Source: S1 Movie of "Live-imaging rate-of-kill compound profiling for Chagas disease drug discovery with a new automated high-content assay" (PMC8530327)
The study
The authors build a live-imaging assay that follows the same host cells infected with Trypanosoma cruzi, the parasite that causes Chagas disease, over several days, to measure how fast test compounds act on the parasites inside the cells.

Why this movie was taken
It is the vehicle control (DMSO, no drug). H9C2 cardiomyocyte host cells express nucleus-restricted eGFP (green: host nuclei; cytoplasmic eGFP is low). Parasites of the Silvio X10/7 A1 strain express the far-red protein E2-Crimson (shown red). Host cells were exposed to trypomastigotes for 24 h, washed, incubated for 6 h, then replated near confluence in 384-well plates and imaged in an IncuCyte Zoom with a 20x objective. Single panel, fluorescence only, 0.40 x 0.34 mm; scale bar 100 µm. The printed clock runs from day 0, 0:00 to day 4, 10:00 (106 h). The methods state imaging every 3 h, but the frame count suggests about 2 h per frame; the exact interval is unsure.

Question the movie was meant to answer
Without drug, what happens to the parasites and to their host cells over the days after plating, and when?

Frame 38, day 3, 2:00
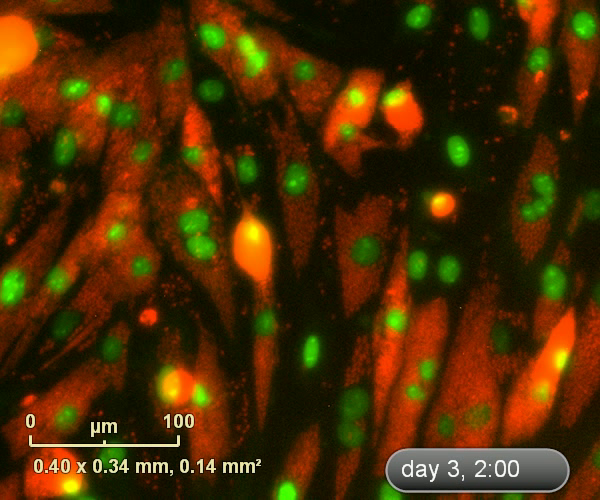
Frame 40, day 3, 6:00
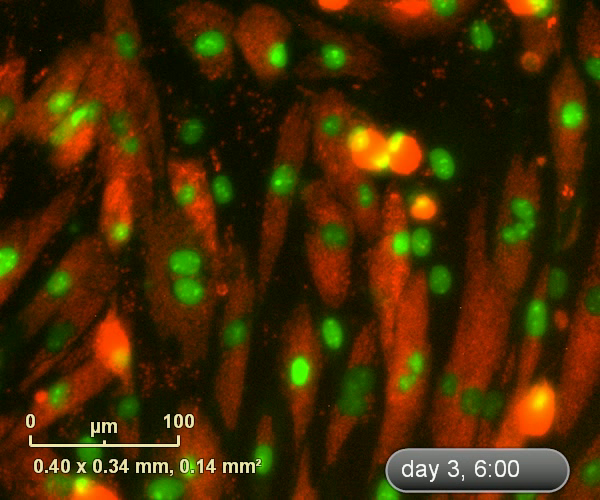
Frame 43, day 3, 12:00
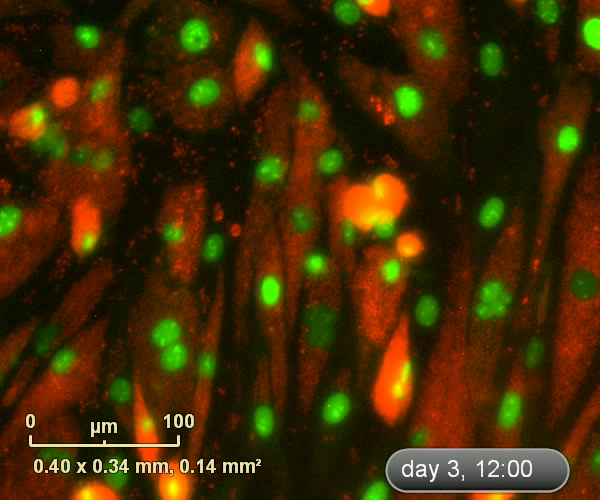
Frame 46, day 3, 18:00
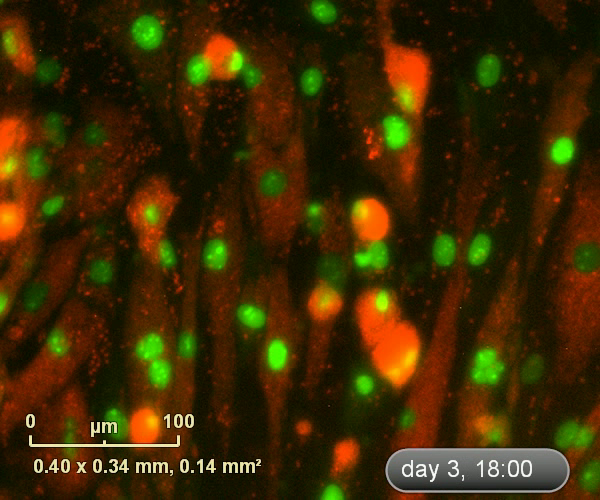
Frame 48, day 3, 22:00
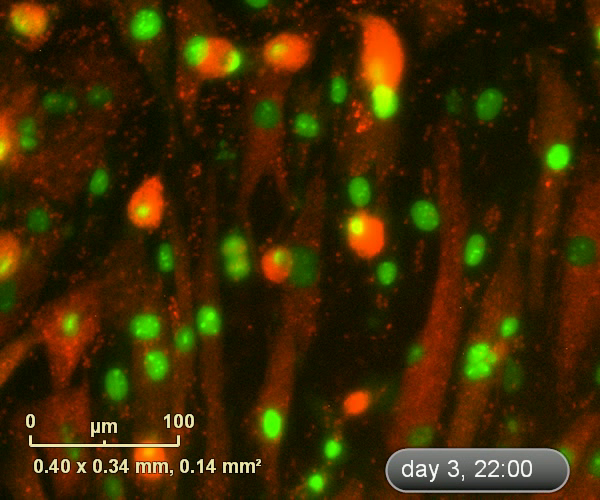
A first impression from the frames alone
Parasite texture inside spread hosts fades from grains to a smooth, dim haze about a day before mass egress. On days 1-2 the amastigotes in flat hosts are separate grains. From about day 3, 2:00 many hosts that are still spread show smooth, dim E2-Crimson. In the same frames, nuclear spots and lone parasites between hosts remain resolvable, so simple loss of focus is unlikely to explain all of it. Mass egress is seen from day 4, 4:00. From established biology, amastigotes become elongated, motile trypomastigotes before exit, and moving slender cells would blur during an exposure. The link to conversion is my inference. Alternatives are parasite lysis spreading E2-Crimson through the host cytosol, multilayer packing, or the raised background after day 2, 18:00. If it is conversion, texture could give a label-free stage readout before release.

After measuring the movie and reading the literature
Parasite-packed cells dim; loss of grain unproven
In one movie of untreated heart-muscle cells full of Chagas parasites, packed cells dim to about half on day 3 and look smooth, and most of the apparent loss of graininess can be explained by crowding and dimming, so the movie does not show whether the parasites are changing stage before release.

What could not be tested comes first. No stage marker, short exposure, optical section or raw image is available, and 0 of 3 other movies has packed, spread hosts. All of this is one field of one movie.

Trypanosoma cruzi divides inside host cells as round amastigotes, turns into slender swimming trypomastigotes, and bursts out. The first reader saw hosts go from grainy to smooth and dim a day before mass release and suggested conversion.

The appearance is real. By day 3 many attached hosts look dim and smooth beside small, resolved parasite groups, and absolute grain amplitude more than halves at matched grey level. Green nuclear texture is stable, so gross defocus is unlikely. The red haze that appears at day 2, 18:00 is additive and shared by two drug wells.

Whether grain fades beyond brightness is not shown. In pooled wide interiors contrast stays within 0.060-0.075 from frame 28 to 48, without steady trend, while brightness halves. Dimming day-2 packed hosts in software gives 0.074-0.075, close to real late values of 0.072-0.085. Two of three followed hosts kept their relative contrast.

Several measurements go the other way. One of three followed hosts lost 24%. Pooled interiors dipped 20% by frame 44, and 31% counted from frame 24. Grain became coarser in both smooth hosts followed, as blur would do. Lone parasites over the hosts and a low noise correction may prop up late contrast, and the pooled area is not the same hosts over time. I therefore put crowding followed by dimming at about 60%, and motion blur from conversion at about 20%.

The cause of dimming is untested: spreading, less reporter, partial exit and bleaching all fit. Complete lysis is unlikely, since smooth hosts keep more grain than uniform haze; partial leak is possible.

The paper reports rising burden, rupture and release on days 3-4, and falling counts after about 50 h, attributed to egress. I found nothing there on texture or dimming, but Fig 3 and several supplements were not opened. The nearest paper tracks conversion with a stage reporter; another shows that stages coexist within a host, which weakens whole-host texture as a marker. At most, the two-fold dimming is left as new.

A side lead: between frames 39 and 50 fixed-threshold spots fall 44%, a mainly brightness-relative count 27%, red area 20%, so part of a count dip might be missed detection.

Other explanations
1. Conversion to motile trypomastigotes blurring in the 900 ms red exposure (about 20% as main cause of the haze; conversion in this window is itself likely). Needed tests: stage marker and short exposure; neither can be run here. For: timing; exposure in Methods; published intense movement inside hosts just before egress; coarser grain in 2 of 2 smooth hosts and 24% contrast loss in 1 of 3. Against: blur of 1.5 px on F28 hosts gives contrast 0.044 and lag-4 0.49, while pooled late frames have 0.072-0.085 and 0.28-0.32; contrast did not fall in 2 of 3 hosts; no slender forms are resolved.
2. Parasite lysis or leak into host cytosol (about 8%). For: reporter leakage is published under drug. Against: late smooth hosts carry grain rms 4.3-6.1 (F42-49), versus 1.6-2.2 in uniform haze and 2.5-3.0 in uninfected nuclei. A partial leak is not excluded, and overlying lone parasites may add to the rms.
3. Defocus or thicker layers (about 8% alone). For: lone red spots broaden slightly. Against: stable green nuclear texture; resolved clones in the same frames.
4. Raised background after F34 (about 4% alone). Real and plate-wide, but additive, decaying, and subtracted here.

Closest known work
Nearest: PMC13228002 (opened, passages): an amastigote-specific green plus constitutive red reporter shows about half of infected hosts mostly converted by 6 dpi, coordinated with egress. Same question answered with a true stage marker; no texture measure in the passages read.
PMC8262949 (opened, passages): confocal live imaging of intense trypomastigote movement inside hosts and no host leakage until sudden egress; no texture or dimming measure in the passages read.
PMC7112235 (opened, passages): amastigotes and trypomastigotes coexist in one host, which weakens a whole-host texture readout.
PMC8268475 (opened, passages): parasite fluorescent protein leaks into host cytoplasm under drug; precedent for the lysis rival.
PMC10128032 and PMC13489841: search abstracts only.
Left as new: at most the two-fold day-3 dimming of packed hosts in one field, cause unknown; I did not find it described in the papers read.

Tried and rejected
Brightness-matched contrast (30-60 band 0.247 at F22 to 0.107 at F46) seemed to support the finding; it is not decisive, because dimming day-2 frames gives a similar drop by moving crowded hosts into the bin. Autocorrelation over mixed areas including edges was replaced by interiors. Hand-placed boxes for a grainy comparison host landed poorly (host C: contrast 0.041-0.152, no clear difference from smooth hosts), so a same-frame numerical contrast between grainy and smooth hosts was not obtained; it rests on pictures. Gain change at F34 was rejected. Integrated red falls 1.59e7 at F35 to 0.90e7 at F50, but saturation and cells leaving make it weak.

